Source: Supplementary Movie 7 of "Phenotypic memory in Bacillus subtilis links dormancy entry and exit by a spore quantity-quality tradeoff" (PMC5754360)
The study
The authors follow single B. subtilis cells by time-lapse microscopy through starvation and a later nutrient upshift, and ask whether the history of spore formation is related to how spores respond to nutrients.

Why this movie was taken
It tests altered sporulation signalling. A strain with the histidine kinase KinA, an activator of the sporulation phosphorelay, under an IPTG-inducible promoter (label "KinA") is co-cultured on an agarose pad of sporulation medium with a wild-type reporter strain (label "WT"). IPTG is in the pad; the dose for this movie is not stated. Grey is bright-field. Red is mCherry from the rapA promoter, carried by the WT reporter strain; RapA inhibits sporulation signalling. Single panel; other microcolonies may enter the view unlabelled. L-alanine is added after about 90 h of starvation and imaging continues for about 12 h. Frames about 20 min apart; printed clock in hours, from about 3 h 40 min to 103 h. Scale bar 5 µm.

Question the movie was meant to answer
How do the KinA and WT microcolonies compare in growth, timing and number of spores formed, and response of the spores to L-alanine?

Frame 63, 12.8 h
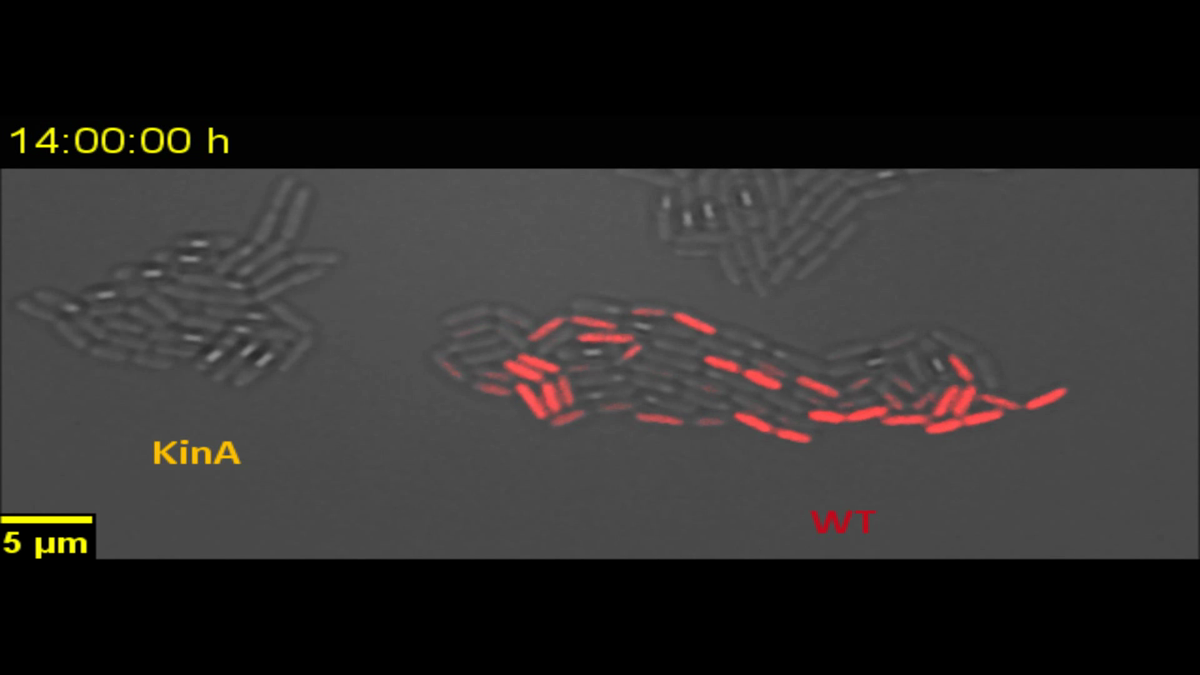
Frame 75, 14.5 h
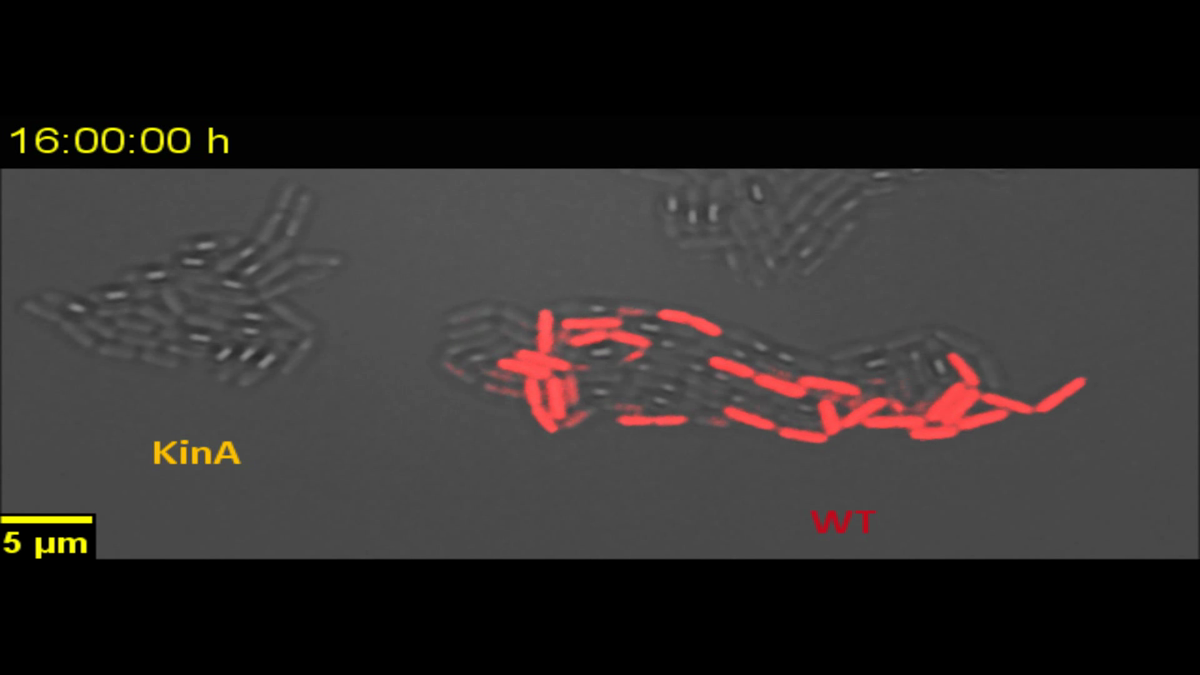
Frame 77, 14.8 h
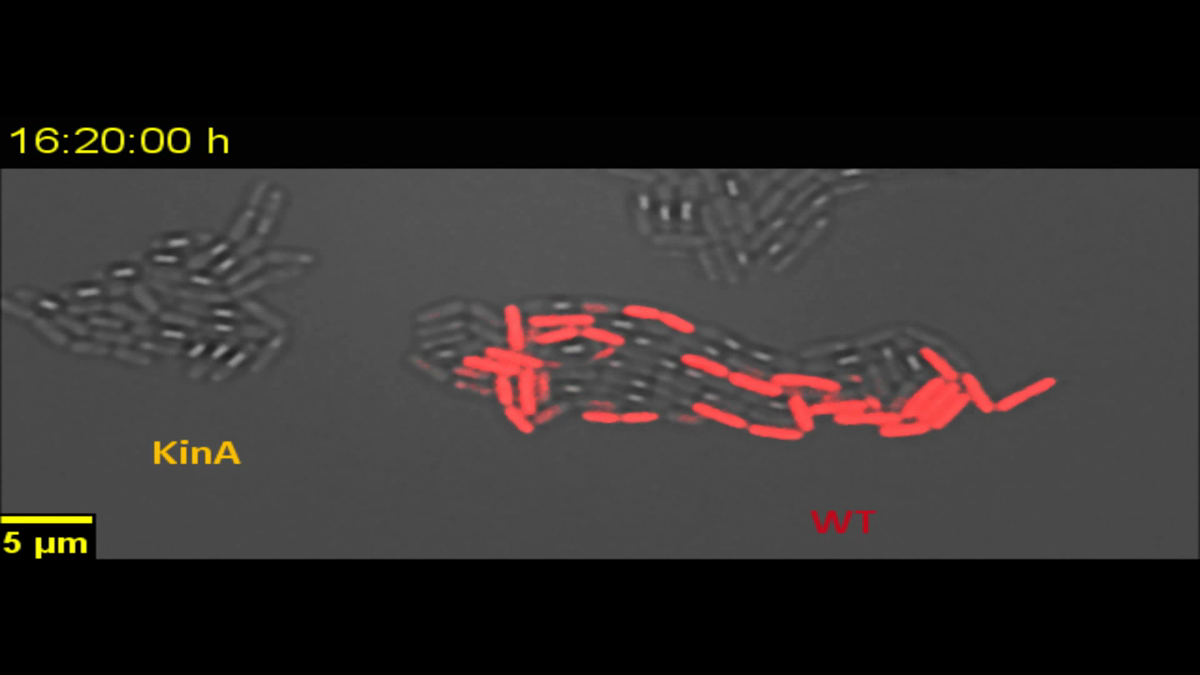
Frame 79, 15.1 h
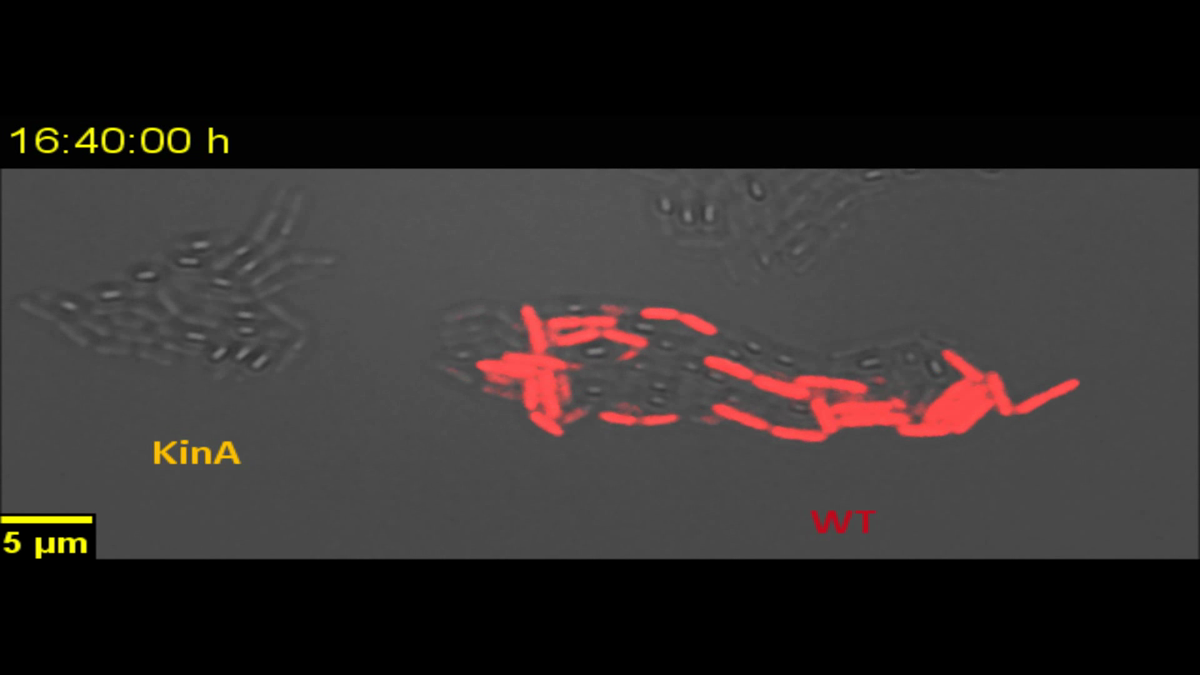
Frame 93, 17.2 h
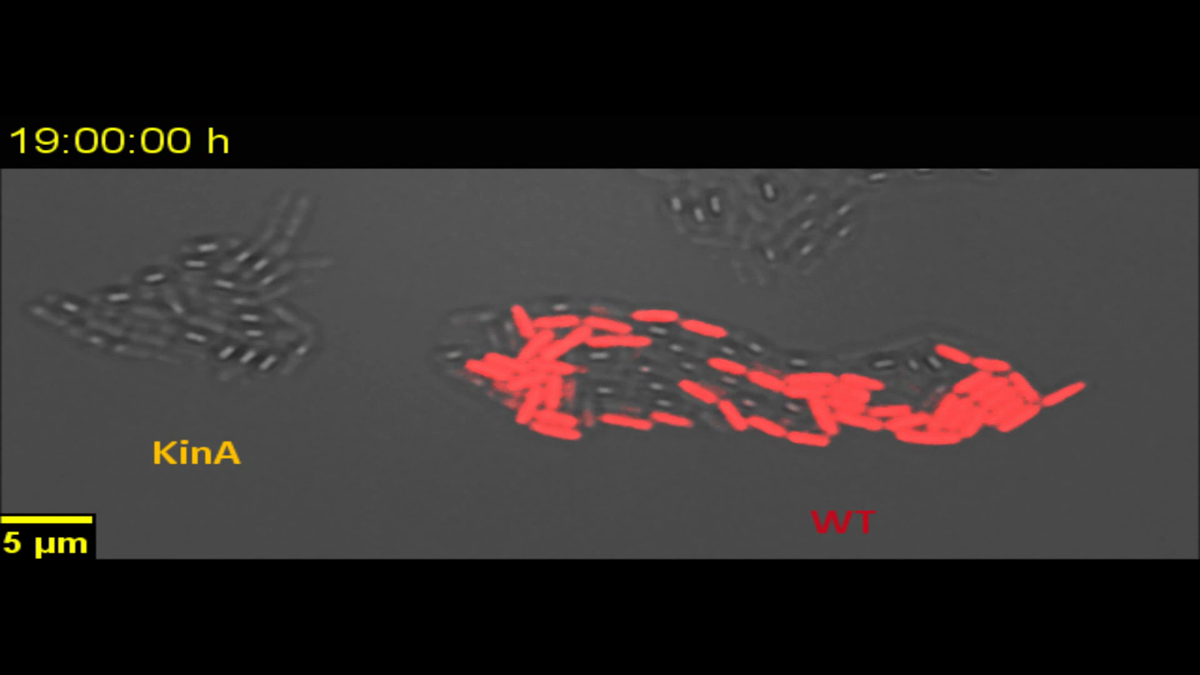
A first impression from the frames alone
Spore birth time predicts revival better than strain. Seen (my tracing): nearly every spore that becomes a rod by 103 h had turned refractile by about 14 h. That is roughly nine of twelve such KinA spores and five of seven such WT spores, and essentially none of the many later spores in either strain. Inference: the higher KinA revival (about nine of 22 against about five of some 55) comes mostly from having a larger share of early spores, not from a uniformly different KinA spore. Established elsewhere: early spores can revive better on L-alanine, partly through alanine dehydrogenase carried into the spore. This movie does not measure that enzyme. The sharpness of the apparent age cutoff and its agreement across strains are worth testing. Numbers are small, with one labelled colony per strain.

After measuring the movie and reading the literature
Earliest-formed spores revive in both strains
In this movie all 14 spores that regrew on alanine, 9 in the KinA-boosted colony and 5 in the normal one, were among the 19 formed first, which fits the source paper's own conclusion that the boosted strain revives better because its spores form earlier, although one colony per strain cannot exclude a direct strain effect.

When B. subtilis starves, some cells make spores within hours and others wait a day or more. The reader claimed that this birth time, rather than strain, decides which spores grow out on L-alanine. The tests that would settle it are missing: many colonies matched for birth time, longer watching, and alanine dehydrogenase measured in the same spores. This movie has one labelled colony per strain and no Ald channel.

The tracing itself holds. Nine of 22 KinA spores and five of 55 traced WT spores became or were becoming rods. All 14 were born by about 13.5 h: 9 of 12 such KinA spores and 5 of 7 such WT spores. None of 58 later spores grew (0 of 10 KinA, 0 of 48 WT). Once birth time is known, strain adds nothing detectable (P = 0.68, and 0.61 with half an hour of jitter), but the interval is wide, a log odds ratio of -1.5 to 2.4.

The second half, that KinA's gain is mostly its larger share of early spores, depends on how finely age is cut. WT rates applied to KinA birth times predict about 9 of 9 revivals with a 13.5 h cut or finer bins, but 4.4 with a 14.9 h cut and 5.0 with the paper's 20 h class. So here that part is consistent rather than proven.

Other movies agree in direction. In Movie 2, six of seven marked growers were among the first spores, against one of eight traced non-growing low-red spores. In Movie 8 the later-forming RapA spores are not visibly growing at 115 h. Movie 9 is the test the reader asked for: regions still rod-shaped at 25 h, after KinA was induced at 20 h, carry almost no growth circles, and the caption says none of those late spores grew.

The conclusion is therefore the source paper's own. It scores birth the same way, says all growing spores were early, rules out a direct KinA effect, and prints this field as Fig. 10c. It also shows that late spores revive when given Ald, so birth time stands in for spore content. That link is untested in this movie.

What I did not find in print is smaller: inside the paper's early class, 10 of 12 spores born by 12.1 h grew, 4 of 8 at 12.1-13.9 h and 0 of 24 at 13.9-20.5 h. The cutoff was chosen after seeing the data and imaging ended ten hours after the first post-shift frame. KinA growers did not emerge in birth order, a weak sign against simple lag. A step and a slope cannot be told apart.

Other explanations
1. KinA changes spores directly. For: strain alone P = 0.002; with the paper's own early class KinA revives 9/22 and WT 5/22 (odds ratio 2.4, P = 0.33), and coarse age bins explain only 4.4-5.0 of 9 KinA revivals; PMC7352945 reports that kinA overexpression alters spores, though it slows germination and burst. Against: no detectable residual effect with finer birth times; Movie 9. About 10% as a main cause, more as a modest contribution.

2. Censoring: later spores would grow if watched longer. For: imaging ends 10 h after the first post-shift frame and some WT growers are only starting. Against: KinA elongation onset does not get later with birth (rho = -0.47, P = 0.2, by eye); RapA spores not growing at 115 h in Movie 8. About 30% that it shapes the exact cutoff, about 5% that it explains the trend.

3. Position or neighbours. Growers lie in several parts of both colonies and the paper reports no pattern, but in Movie 9 early spores and growers share the centre, so position is not excluded there. About 5%.

4. Tracking or focus artefact. Births checked in strips; result survives 0.5 h jitter for strain. About 3%.

5. Sharp threshold versus slope. Up to 12.1 h: 6/8 KinA, 4/4 WT; 12.1-13.9 h: 3/4 and 1/4; later 0/10 and 0/47. Undecided.

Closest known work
PMC5754360 (source, opened): nearest. Same claim, same birth scoring, same field, plus causal controls (late KinA, late Ald). Left as new: only the fall-off of revival within its 10-20 h early class, and the birth-matched two-strain comparison.

PMC7784978 (opened, passages): same group, 2020; KinA 'quality strategist' against WT on L-alanine; quality depends on when the spore forms, not its age since; early spores revive better in both strains of that experiment. No birth-matched continuous curve in the passages read.

PMC7352945 (opened, passages): kinA overexpression gives changed spores with slower germination and burst; birth time not followed. Differs in direction.

Three searches found no revival against continuous formation time across strains.

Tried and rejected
First tracking run returned nothing; the next ones lost registration at frame 77 and were discarded. Threshold births before 10 h came from dim frames and were replaced by strip readings. Some WT labels were misplaced after the upshift because the colony deforms; growers were matched by neighbour pattern. The unlabelled top colony is cut by the frame edge and was not counted. Movie 8's WT colonies were too crowded for the cutoff. The automatic spore count in Movie 9 picked up label edges and is not used. My first statement that age fully accounts for the KinA total was narrowed after coarse bins predicted only 4.4-5.0 of 9.

